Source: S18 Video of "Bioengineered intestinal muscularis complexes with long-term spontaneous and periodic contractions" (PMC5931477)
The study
The authors isolate intestinal muscularis cells (IMC, the cells of the intestinal smooth muscle layers) from 3 to 7-day-old C57BL/6 mice, culture them in a serum-free "muscularis medium", and test cell composition, contractile behaviour, drug responses, and culture on scaffolds or together with intestinal epithelium.

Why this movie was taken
It belongs to the co-culture part. IMC were grown for 21 days in muscularis medium, then epithelial cells from intestinal crypts of 6-week-old mice were placed directly on them, without added EGF or Matrigel, and kept for 4 days. No drug or stimulus is mentioned. Single greyscale transmitted-light view (probably phase contrast), with no fluorescent marker shown. The arrow and the asterisk each mark an epithelial cluster; the arrowed one was used for the authors' shape measurements. Magnification 100x, room temperature (22 to 25°C), played in real time; no clock or scale bar is printed, and many file frames are duplicates.

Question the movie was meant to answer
How do the epithelial clusters and the surrounding muscularis cells behave over time in co-culture, and does either affect the position or shape of the other?

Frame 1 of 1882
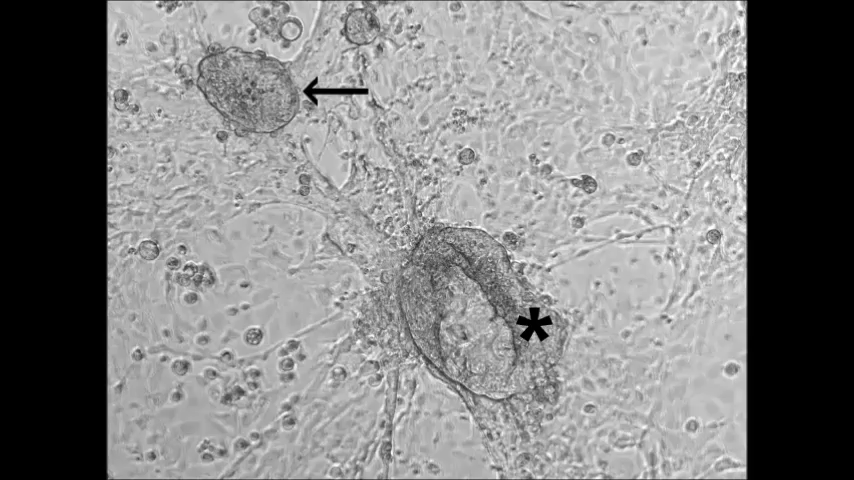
This co-culture puts back together two layers that are neighbours in the gut wall: a contractile muscularis network and clusters of crypt-derived epithelium. Muscularis preparations can contain smooth muscle cells, interstitial cells of Cajal, enteric neurons, glia and fibroblasts, which this unlabelled view cannot tell apart. In intact gut, Cajal cells generate slow waves that open calcium channels in coupled smooth muscle; calcium then activates myosin, and the muscle shortens. Crypt epithelium normally depends on niche signals such as Wnts and EGF. With no EGF or Matrigel added, the muscularis cells probably supply some of that support.

After four days together, the epithelium persists as cohesive clusters. The arrowed one is a compact oval with a sharp, continuous border, and the dark specks within it may be shed or dying cells. The larger asterisked cluster has a thick, folded wall around a paler centre, probably a lumen. Elongated muscularis cells have gathered into strands that converge on this cluster, and one tract runs toward the arrowed one, so contraction could be transmitted mechanically. The scattered round bodies are probably detached or dying cells.

A single frame cannot show contraction. The test is whether the clusters shift or deform in time with the muscularis, perhaps slowly at room temperature.

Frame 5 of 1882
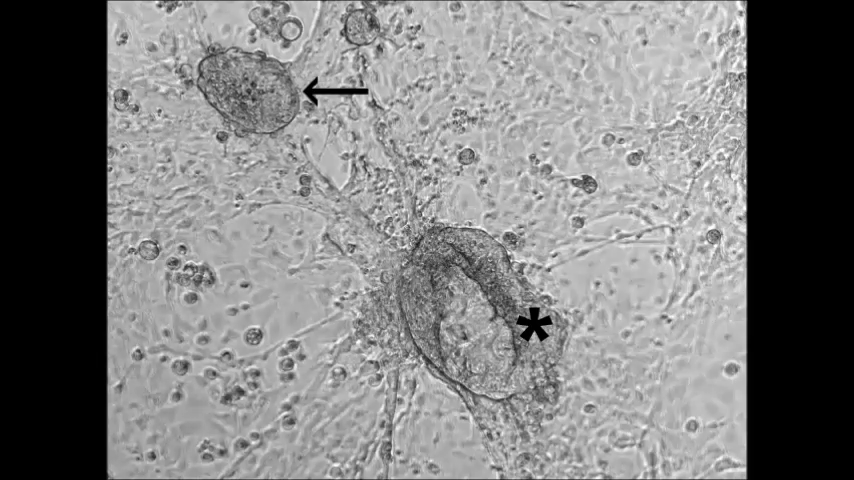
The muscularis network is almost still over these four file frames, but a very small inward pull may already be starting. The paired round cells on the tract and the arrowed cluster shift toward the asterisked one by less than a hundredth of the arrowed cluster's length, while loose cells away from the tract and the folded wall of the asterisked cluster do not move. The arrowed cluster keeps its oval outline. A shift this small would not by itself prove a contraction.

Such a small change is expected: in real time this span is probably a fraction of a second and includes duplicate frames, whereas intestinal smooth muscle usually needs longer to shorten, because calcium must first activate myosin light-chain kinase and myosin then cycles slowly, more so at room temperature. If the shift is real, the next frames should continue it in the same direction. The two clusters' present shape and spacing serve as the baseline for judging later movement.

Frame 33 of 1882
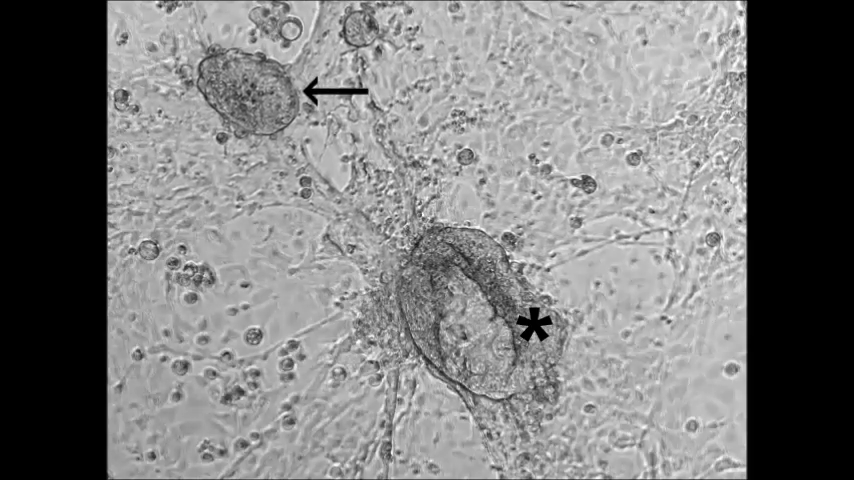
The muscularis tract between the clusters makes a small inward pull and has already begun to let go. The arrowed cluster moves toward the asterisked one by about a fiftieth of its own length, turns back about two-thirds of the way through the interval, and by this frame has given up part of that movement. The paired round cells on the tract go further than the cluster, and the small round cluster beside it moves slightly too. The asterisked cluster and many loose cells hold still, so the whole dish is not drifting.

Smooth muscle shortening along the tract is the likeliest source, transmitted through its attachments to the epithelium. The epithelium's own actomyosin could also deform it, but would not readily move the paired cells farther than the cluster itself. The oval lengthens along the tract by only about 1% at the height of the pull, so the cluster is carried more than deformed. The turn-back is the first sign of a contraction-relaxation cycle.

On the far side of the asterisked cluster, beyond a cell-free gap, a separate patch of strands and round cells also begins to slide. Its timing differs from the tract's, so more than one region of the muscularis is probably mechanically active.

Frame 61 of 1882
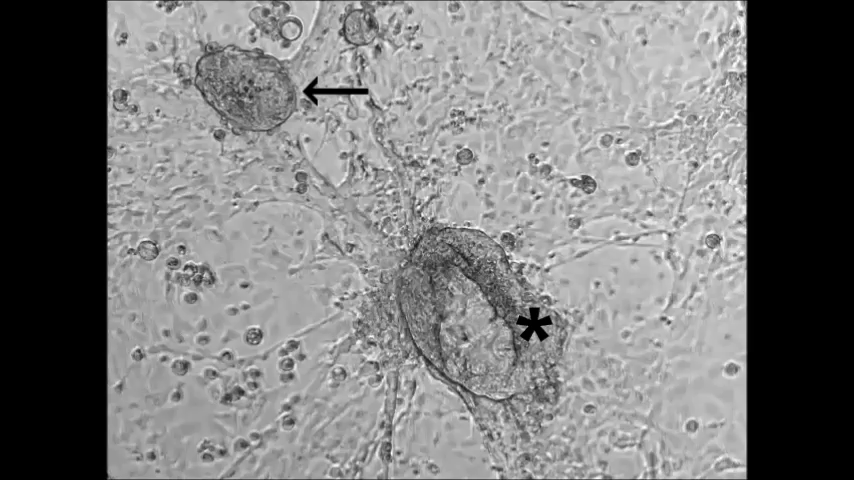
The muscularis tract goes on releasing, so the arrowed cluster moves away from the asterisked one in a gradual drift rather than a twitch, passing beyond where it started. The paired round cells on the tract and the small cell at the cluster's lower edge travel with it, while the asterisked cluster barely moves. Loose cells in the nearby cell-free area stay fixed, so this is tissue movement and not dish drift.

The tissue between the clusters must be lengthening. Most likely smooth muscle there is relaxing, as calcium falls and myosin phosphatase lowers tension so that stretched matrix and neighbours recoil; muscularis beyond the arrowed cluster pulling outward could add to it. The reversal fits a contraction-relaxation cycle, but one reversal cannot show rhythm. The epithelium becomes about 2% shorter along the tract as the pull fades, so it is still moved more than deformed.

The separate patch beyond the asterisked cluster keeps sliding and slows toward a new position, over a distance comparable to the first small pull of the tract. It may be a second contractile region letting go, or one being drawn by tissue out of view.

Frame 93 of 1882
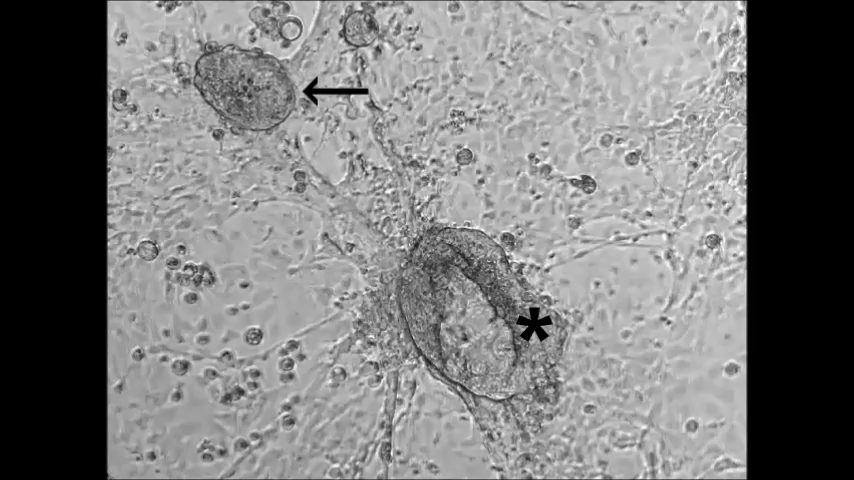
The patch of muscularis carrying the arrowed cluster goes on moving away from the asterisked cluster, but slows and nearly stops, as if reaching the end of a relaxation or settling into a new balance of forces. The epithelium, the small cell at its lower edge and the paired round cells on the tract shift slightly together, mostly in the first half of the interval. The asterisked cluster stays put, so the tissue between them has lengthened a little more.

A decelerating drift suits viscoelastic recoil as smooth muscle tension falls: myosin detaches slowly while stretched matrix and neighbouring cells pull back. A weak, sustained contraction beyond the arrowed cluster would look much the same.

The cluster keeps its oval to within about half a percent, so at this low tension it mainly rides on the tissue. The separate patch beyond the asterisked cluster has also almost stopped.

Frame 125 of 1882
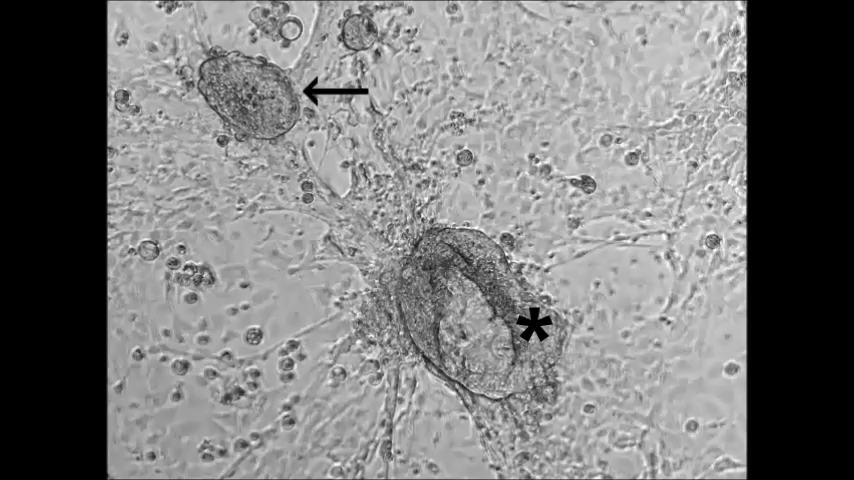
The muscularis tract between the two clusters is now contracting, the clearest pull so far. The arrowed cluster stays almost still at first, then moves toward the asterisked cluster with growing speed. The paired round cells on the tract travel farther than the arrowed cluster, while the asterisked cluster largely holds its place. Shortening is therefore probably concentrated between those cells and the asterisked cluster, where the strands converge. The cell-free gap beside the tract is drawn out the same way.

This quickening fits rising calcium activating myosin across more coupled smooth muscle cells, though Cajal-cell pacing cannot be seen. The reversal makes the preceding outward drift more likely a relaxation, but does not establish a regular rhythm.

The arrowed epithelium also looks slightly narrower and longer along the tract, its leading edge advancing more than its trailing edge. It may now be deformed as well as carried, probably through its attachments to the muscularis, although tilting could contribute.

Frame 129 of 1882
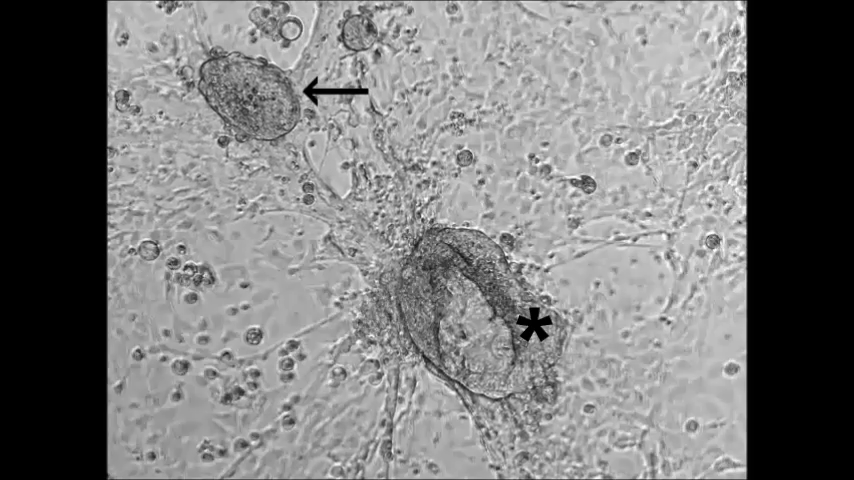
The muscularis tract between the clusters keeps shortening, and within only four file frames it draws the arrowed epithelium a little closer to the asterisked cluster. The paired round cells on the tract and the inner tip of the cell-free gap move the same way, at least as far as the cluster. The asterisked cluster and the loose cells away from the tract stay put, so the pull remains local. The step is small but keeps the direction of the last interval, as expected while calcium-activated myosin is still building force; nothing yet suggests relaxation.

The arrowed cluster's leading edge again advances slightly more than its trailing edge, and the small cell at its lower border travels with it. This modestly supports the epithelium being stretched along the tract as well as carried, probably because its attachments are pulled mainly from one side. The difference is close to measurement error, and a tilt could mimic it. The specks stay distinct.

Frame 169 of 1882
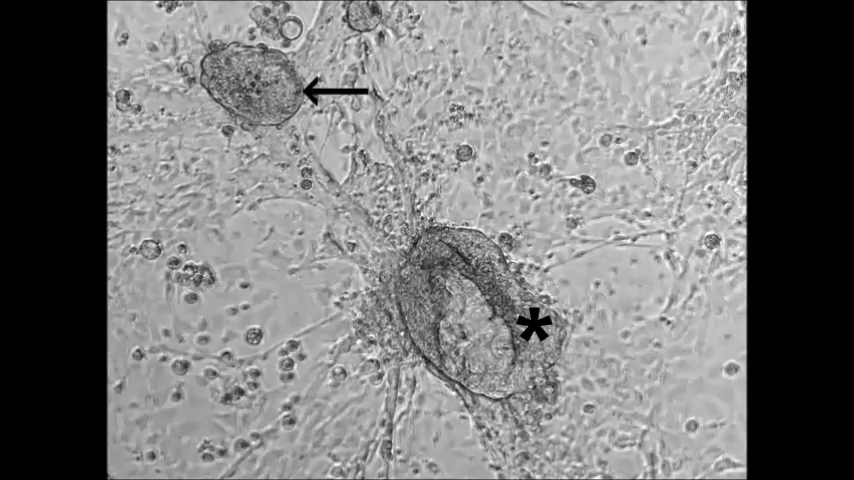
The muscularis is probably contracting beyond the small round cluster, out of view, and swings the whole patch sideways just as the tract lets go. The inward pull first peaks and stalls. The arrowed cluster then moves partly outward, as expected from release of the tract, but more across the tract, toward the side of the small round cluster, fastest in the middle of the interval and slowing toward its end. The small round cluster moves farthest, by nearly a fifth of the arrowed cluster's length, and the paired round cells and the arrowed cluster somewhat less; the asterisked cluster shifts only slightly. Strands above the asterisked cluster are carried the same way.

The cross-tract component cannot come from the tract simply relaxing, because release would send the cells back along its line. A second, active pull from the small cluster's side explains both the direction and the gradient. Two patches of muscularis may therefore be contracting in turn.

The arrowed epithelium is also reshaped. It loses the lengthening it had gained during the inward pull, becomes shallower along the tract and slightly broader across it, and turns by about five degrees. Its area hardly changes, which fits an elastic body pulled from a new side better than tilting.

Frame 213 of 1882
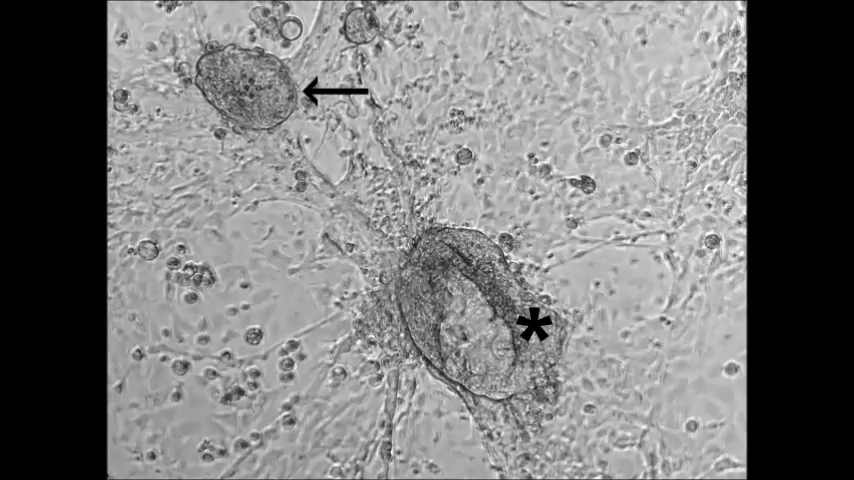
The sideways pull from beyond the small round cluster is letting go, and the patch swings back across the tract. The small round cluster, which had been drawn farthest, returns most of that way, fastest early and then slowing. The arrowed epithelium, its lower-edge cell and the paired round cells make the same return, so they largely undo the sideways part of their previous movement. This supports a transient contraction out of view that is now relaxing, as calcium falls and myosin is dephosphorylated, with stretched tissue recoiling. No extra pull from the opposite flank is needed.

Along the tract the epithelium hardly recovers: it drifts slightly farther from the asterisked cluster and settles there. The tract has therefore also released, and behaves as a slack tether whose end had been swung aside.

The arrowed epithelium turns back by about three degrees with the swing, and stays slightly short along the tract, as expected of an elastic body under low tension.

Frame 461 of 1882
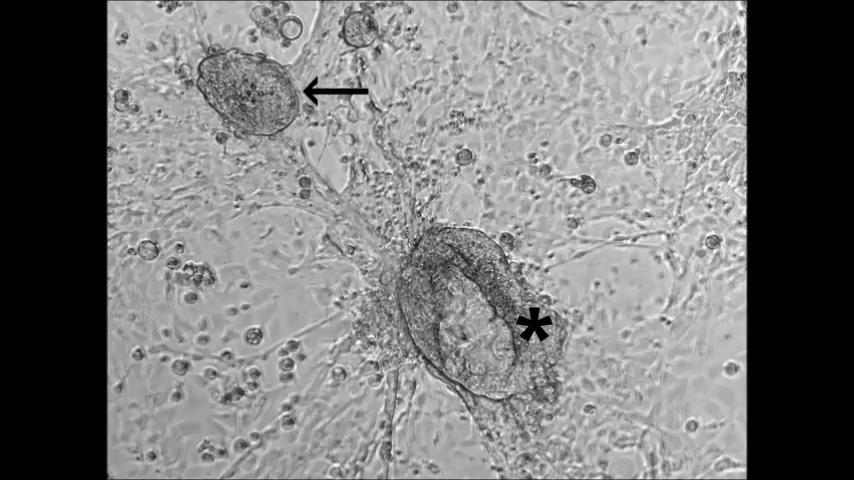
The muscularis now shows a rhythm. The tract pulls the arrowed epithelium toward the asterisked cluster twice in this interval, about 100 file frames apart, and the current frame catches a third pull beginning. Each pull carries the epithelium by about a tenth of its length and the paired cells about half as far again. The asterisked cluster barely moves.

The two completed cycles differ. After the first pull the epithelium simply moves back outward along the tract. After the second, the patch swings across the tract toward the small round cluster, which moves farthest, and then returns more slowly, repeating the sideways swing seen earlier. At least two muscularis regions therefore contract: the tract at each cycle, and a region beyond the small round cluster that joins some cycles just as the tract lets go.

The repeated order suggests coupling between them, perhaps by Cajal cells, which in intact gut pace smooth muscle through gap junctions (PMC7806270), but intrinsic smooth muscle activity, enteric neurons or mechanical stretch could also do it.

The arrowed epithelium becomes a few percent longer along the tract and narrower across it during inward pulls and rounds up afterward, with almost no change in area. It behaves as an elastic, attached load.

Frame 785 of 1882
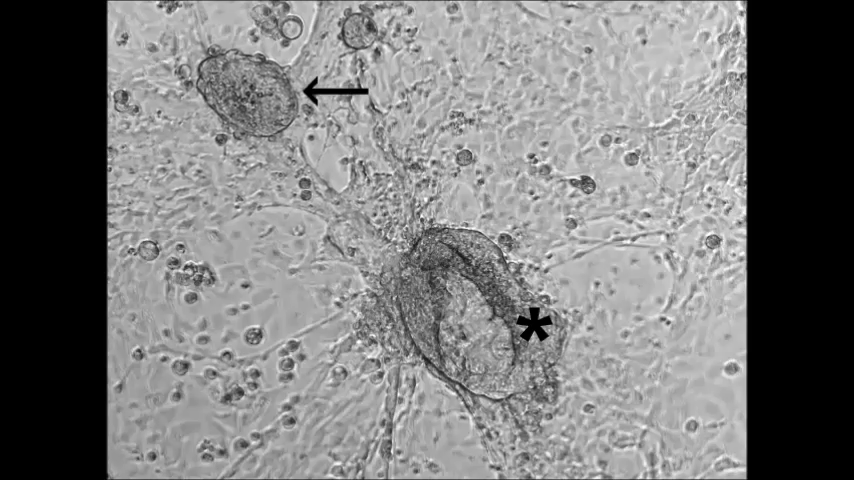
The muscularis on the outer flank of the arrowed cluster makes a large contraction in this interval, the strongest movement so far. After an ordinary inward pull and release, a second inward pull gives way abruptly to a fast sideways haul, away from the side of the small round cluster. The arrowed epithelium is carried by more than a quarter of its length and the small round cluster almost as far. Tissue between the arrowed cluster and the outer cells bunches up, since those outer cells move much less; this places the shortening just beside the epithelium. The direction is opposite to the earlier sideways swings, so a third contractile region is probably involved.

The patch then recovers: it slides back across the tract, quickly then slowly, before the tract pulls it rapidly toward the asterisked cluster, pauses, and lets it slip partly back. The ordinary cycle therefore resumes at once, with calcium and myosin activity probably rising and falling again in the tract.

The epithelium turns a few degrees and shortens along the tract by about 4% during the haul, then lengthens again in the next pull. It keeps its border, specks and area, and the paired cells stay attached, so its ties to the muscularis withstand this loading.

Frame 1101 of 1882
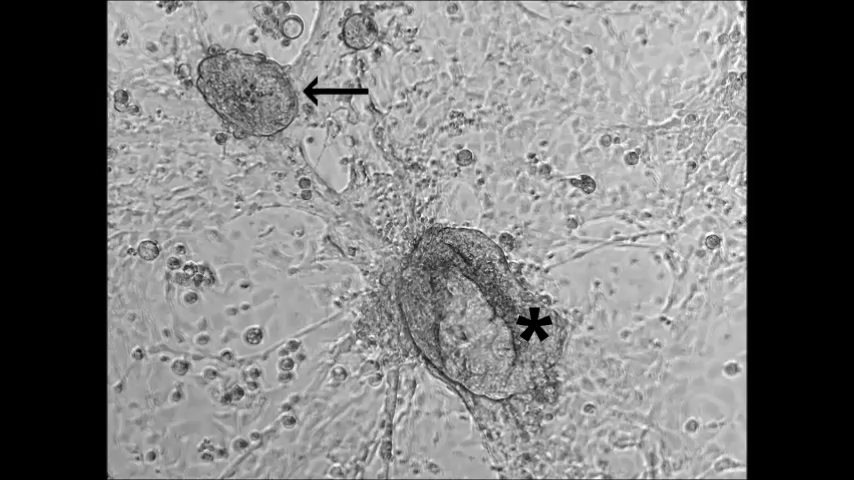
The muscularis keeps up its rhythm without visible fatigue: the tract makes two more full pulls and is starting a third. Three regions take part. Early on, a patch beyond the asterisked cluster, across the cell-free gap, contracts and releases on its own, moving strands and round cells there while the tract is still lengthening. The first tract pull then ends in a sideways swing toward the small round cluster, which again moves farthest and returns more slowly. The second pull has no such swing.

In that latest cycle the tract yields outward, quickly at first and ever more slowly, then pulls inward again faster than it let go. That asymmetry suits smooth muscle: calcium-driven myosin shortens the tract quickly, while dephosphorylation and viscoelastic recoil restore its length slowly. Inward and outward paths nearly coincide, so one contracting tract plus recoil could explain this cycle, with other patches contributing only in some.

The paired cells move about one and a half times as far as the epithelium, and tissue nearer the asterisked cluster also moves more than the epithelium. Shortening is therefore concentrated near the asterisked cluster, which itself gives way only slightly, in the opposite direction. The arrowed epithelium lengthens about 4% at each pull and recovers, keeping its area and border.

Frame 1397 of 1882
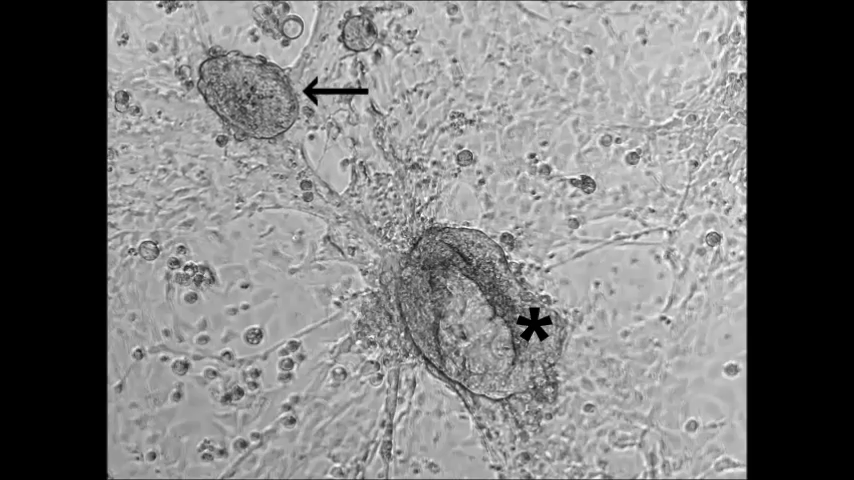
The muscularis on the outer flank of the arrowed cluster contracts strongly a second time, and the network then returns to its ordinary working state. At the start of the interval the inward pull completes, then gives way to a fast sideways haul away from the small round cluster's side. The epithelium is again carried by about a quarter of its length, with the small round cluster following and the outermost cells moving much less. It turns several degrees, then recovers its position and angle.

Two plain pulls follow, without a sideways swing. In the latest cycle the tract yields outward ever more slowly and rests briefly. It then pulls the epithelium inward quickly, holds near its shortest length and begins to let go. The pause probably reflects low calcium between activations; the hold and slower release fit myosin that keeps bearing tension until it is dephosphorylated.

In this cycle outward and inward paths nearly coincide, as expected of one dominant tract plus elastic recoil, whereas the haul needs another active region. The paired cells move about half as far again as the epithelium. The epithelium is about 5% longer along the tract at peak pull and 4% narrower, with little change in area, then recovers. No tearing or lasting displacement follows. The pacemaker remains unidentified.

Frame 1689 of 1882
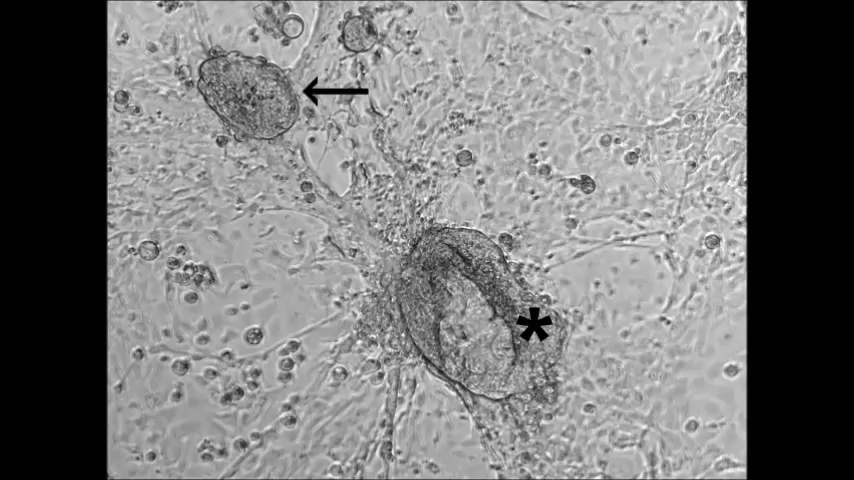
The muscularis remains rhythmic, with no loss of stroke or attachment: two more pulls are completed, the second drawing the paired cells closer to the asterisked cluster than any before. Neither ends in a sideways swing or haul. The other contractile patches beside the arrowed and small round clusters therefore seem to have stopped joining in. The patch beyond the asterisked cluster does act again early in the interval, contracting and releasing out of step with the tract.

In the latest cycle the tract shortens quickly, slows near its shortest length, then lengthens over a longer period and nearly rests. Another fast pull is under way now. Repeating this order suggests that smooth muscle cells recover between activations, probably by clearing calcium and dephosphorylating myosin, although neither is visible.

The paired cells move about 1.6 times as far as the lower-edge cell of the arrowed epithelium, along almost the same path inward and outward, which favours one dominant tract plus elastic recoil. The asterisked cluster gives way slightly toward the arrowed one at each pull; tissue reaching it from other sides probably balances most of the force.

The arrowed epithelium lengthens by about 5% along the tract at peak pull, narrows, then rounds up during release, without lasting change in size or border. This movie shows no clear epithelial control of the rhythm.

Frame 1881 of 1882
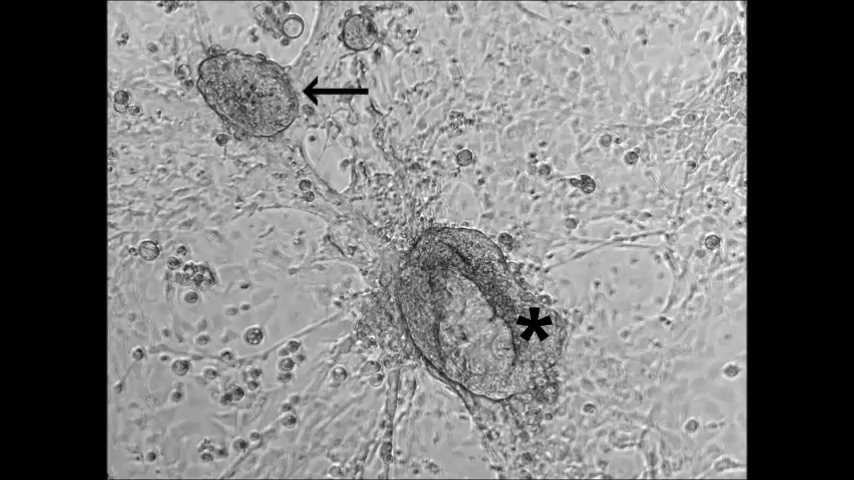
The muscularis finishes the pull already under way, completes one more contraction, and the movie ends as it relaxes. After the first peak the tract yields outward ever more slowly and nearly rests, then pulls inward, fastest midway, and slows to its shortest length. It starts to let go gently, then quickly, and is still lengthening at the last frame. The quick release and slow tail of the first cycle probably reflect myosin losing force as calcium falls, with stretched matrix and cells recoiling until their tension is spent.

The paired cells again travel about half as far again as the lower-edge cell of the arrowed epithelium, while the asterisked cluster moves only slightly, toward the arrowed one. The arrowed epithelium lengthens along the tract by 4 to 5% during the pull and narrows by about as much, then rounds up on release, keeping its area and outline. Equal and opposite changes in length and width are hard to explain by tilting.

Muscularis contraction thus repeatedly displaces and reversibly deforms the attached epithelium. In the other direction, the asterisked cluster sits at a stable hub, but muscularis cells cultured alone in the same study also contract rhythmically and form strands meeting at nodes. Epithelium is therefore not required for either, and this movie cannot show whether it alters them.

